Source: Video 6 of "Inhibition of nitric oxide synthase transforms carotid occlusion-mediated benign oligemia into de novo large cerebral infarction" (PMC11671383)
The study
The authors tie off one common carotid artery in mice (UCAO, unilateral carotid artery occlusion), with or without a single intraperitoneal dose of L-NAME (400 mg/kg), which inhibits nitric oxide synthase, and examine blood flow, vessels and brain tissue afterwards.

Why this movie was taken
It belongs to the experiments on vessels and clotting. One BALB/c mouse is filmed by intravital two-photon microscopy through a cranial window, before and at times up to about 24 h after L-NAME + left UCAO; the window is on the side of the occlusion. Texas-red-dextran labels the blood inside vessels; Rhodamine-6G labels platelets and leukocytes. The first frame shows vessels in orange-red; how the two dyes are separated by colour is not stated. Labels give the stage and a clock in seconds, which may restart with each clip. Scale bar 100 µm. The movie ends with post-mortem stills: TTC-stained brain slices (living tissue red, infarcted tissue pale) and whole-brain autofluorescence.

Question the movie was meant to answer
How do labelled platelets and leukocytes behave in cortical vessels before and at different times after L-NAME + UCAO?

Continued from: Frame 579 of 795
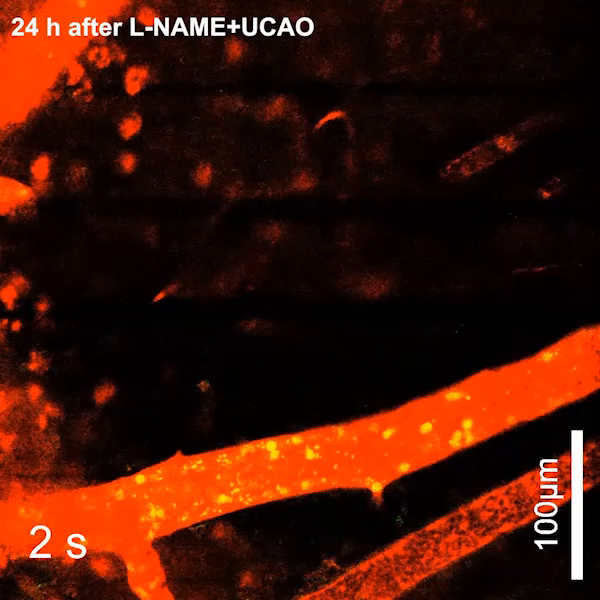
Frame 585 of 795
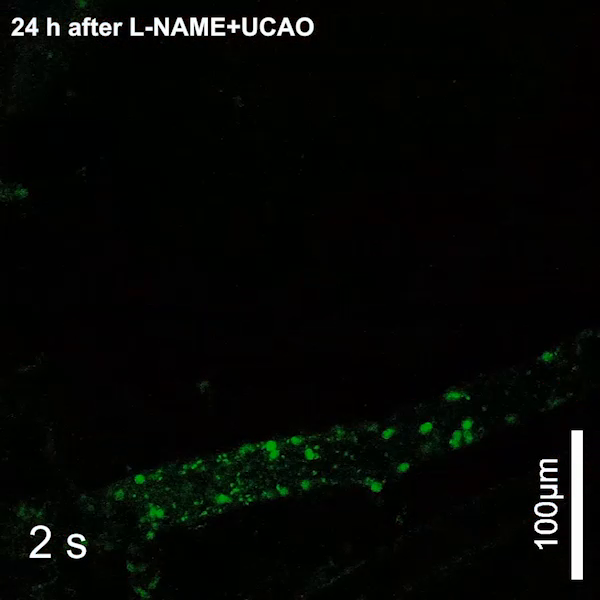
At 24 h, platelets and leukocytes stud the upper paired vessel as many separate cells rather than forming one clot. With the Texas-red-dextran faded out, roughly 20 larger Rhodamine-6G spots remain in place, against four bright ones at 4 h. The 15 µm clump now resolves into at least three touching bodies of about 6–8 µm each, which favours clustered leukocytes over a solid platelet mass. The 1–3 µm specks crowd the stretch between the branch mouths and fit platelets or tiny aggregates. Spots in mid-lumen are probably attached to the vessel's near or far wall, viewed face-on.

Labelled cells also lie in the larger side branch, but the lower paired vessel has none clearly, so retention remains vessel-selective. As the plasma dims, small dark gaps emerge in the upper lumen, probably red cells that saturation had hidden.

Most rounded bodies outside the large edge vessel vanish with the dextran, so they are unlikely to be emigrated, Rhodamine-6G-labelled leukocytes; plasma-laden cells or vessel cross-sections remain possible.

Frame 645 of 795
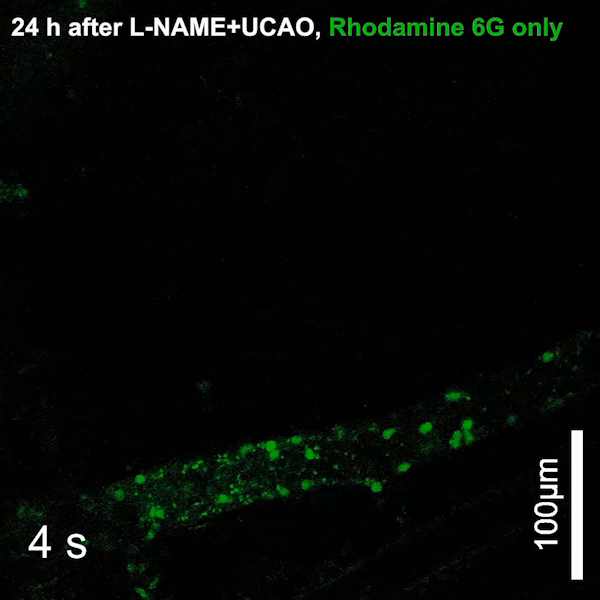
At 24 h the platelets and leukocytes in the upper paired vessel form a settled population, with almost no exchange over about 2 s of Rhodamine-6G alone. The larger cells, the touching group near the facing wall, the cells in the side branch and most of the 1–3 µm specks keep their places. None visibly rolls, detaches, joins or grows, and no plug forms. At 4 h one cell rolled along this wall and small specks sped past, so retention now looks firmer as well as more extensive.

Even the tiny specks stay put, which fits platelets bound to endothelium or to attached leukocytes. Firm leukocyte arrest usually depends on integrins, which this movie does not test. No labelled cell can be followed through the lumen, unlike at 10 min, 1 h and 4 h. Since blood has stalled in the neighbouring vessel, flow may have slowed or stopped here too, which would also hold free cells still; but the brighter, grainier background could hide faint passing cells. Many cells follow both walls, favouring attachment. Lost nitric oxide, low flow and a day of inflammation could all contribute.

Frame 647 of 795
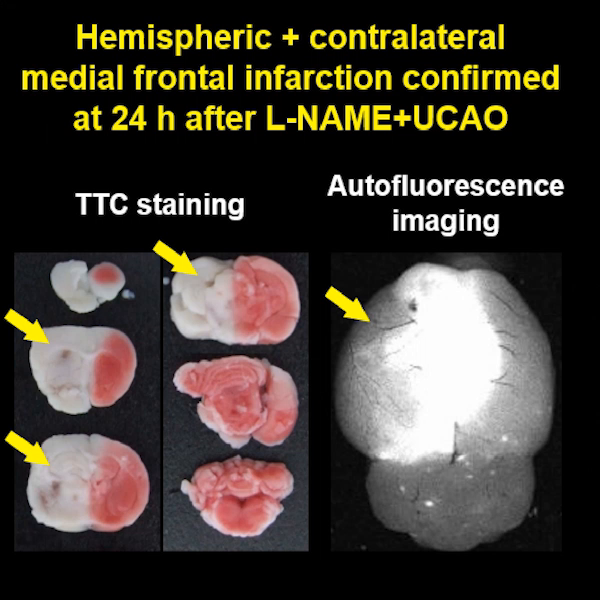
By 24 h, nearly the whole hemisphere on the ligated side has lost metabolic function, and damage crosses the midline at the front. Living cells reduce TTC to a red product, mainly through mitochondrial dehydrogenases. The affected hemisphere is almost uniformly pale in the four anterior slices, and the medial part of the other side is also pale in the first three. In mice the anterior cerebral arteries usually join into a shared trunk, which could explain this crossing. Cerebellum and brainstem stay red, as expected from their vertebrobasilar supply.

Autofluorescence brightens most around and across the midline, and less over the lateral cortex. Saturation, and possibly residual dye, keep it from mapping the infarct exactly.

The filmed cortex therefore probably lay within dying tissue, which fits the stalled red cells in the lower paired vessel and favours injured cells or leak for the dextran-positive bodies. That vessel stalled without visible adherent cells, and the vessel full of them kept an open lumen, so adhesion in view does not explain the infarct. Low inflow or obstruction elsewhere probably contributed, and some adhesion could be a consequence of injury.

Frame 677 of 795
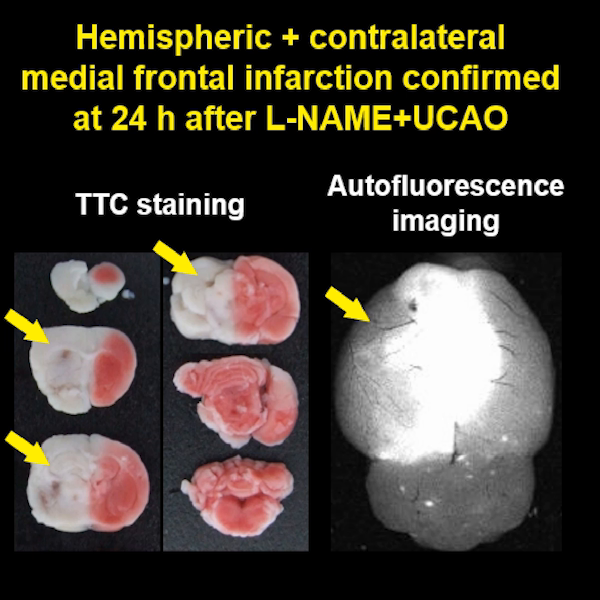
These are fixed post-mortem tissues, so nothing changes over this interval, and the stills cannot show when the cells died or in what order.

The slices do add some detail about the injury. Small brownish patches lie deep in the pale hemisphere, around the striatum, in the second and third slices. They could be trapped red cells in congested vessels or small haemorrhages; surviving tissue is less likely, because they lack the even red of the spared side. In the second slice the ligated hemisphere also looks wider than its partner, which would fit swelling as dying cells and leaky vessels take up water, although an oblique cut could do the same.

On the opposite side, the striatum and lateral cortex still reduce TTC, so damage there stays medial. That supports the earlier suggestion of shared anterior cerebral supply, but the stills do not show whether clot, narrowing or low pressure stopped the flow.

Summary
Endothelial nitric oxide normally keeps vessels relaxed and restrains platelet and leukocyte adhesion. L-NAME removes that restraint, and carotid ligation lowers inflow. Before treatment, red cells streamed through a capillary and Rhodamine-6G showed no build-up. At 10 min and 1 h, single labelled cells sped through the upper paired vessel at about 0.6 and 0.3 mm/s; one fixed spot was present at 1 h, when some capillaries already looked stalled. By 4 h about four bright spots were held at the wall, and one cell crept away from its neighbour, then rolled 17 µm downstream at roughly 35 µm/s. By 24 h roughly 20 larger cells or small clusters and many 1–3 µm specks covered this vessel, almost without exchange. It was not plugged, but red cells in the lower paired vessel stood still. Post-mortem TTC at 24 h showed infarction of nearly the whole ligated hemisphere and the other side's medial front. Adhesion accompanied this injury, but the movie does not show that it caused it.

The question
The movie answers it largely for this field. Labelled cells pass without build-up at 10 min (frames 185–241; transit near 211–223), and again at 1 h apart from one possible adherent cell (317–381; transit near 333–339). At 4 h adhesion is sparse and mostly firm, with one clear rolling event (391–479). At 24 h adhesion is dense and settled (517–645; frame 517 still carries the 4 h caption). The cells form separate spots and small groups, not an occluding clot in view. Rhodamine-6G cannot distinguish platelets from leukocytes; size is only a guide. With one mouse, clips of a few seconds and no control for either treatment alone, the cause of adhesion stays open.

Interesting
1. Adhesion favours one of two neighbouring vessels. Its flow runs the same way at 10 min, 1 h and 4 h, and the larger side branch meets it like a tributary, which fits a vein; leukocytes attach mainly in venules elsewhere. The selectivity is clear; vessel identity is a moderate-confidence guess. Following branch flow directions and an arterial smooth-muscle label would test it.

2. At 24 h the lower paired vessel holds a fixed pattern of red-cell-sized gaps for about 2 s, so its blood is stalled or nearly so, though it contains no clear adherent cells. It measures about 34 µm, against 48 µm before; the upper vessel measures 44 µm. Low inflow, constriction or a blockage out of view could explain this. In a companion movie of the study, arterioles in another mouse narrowed as flow became sluggish around 4 h, then widened as it returned. Confidence is high for near-stasis in this clip, low for its cause or duration. Repeated line scans with depth stacks would test it.

3. Rounded dextran-positive bodies, 10–18 µm across, surround the large edge vessel at 24 h and mostly lack Rhodamine-6G. They could be perivascular macrophages or injured cells that took up leaked plasma; cross-cut vessels remain possible. Confidence is moderate that they are new, low on identity. Macrophage reporters, a cell-death dye and staining for endogenous albumin would test this.

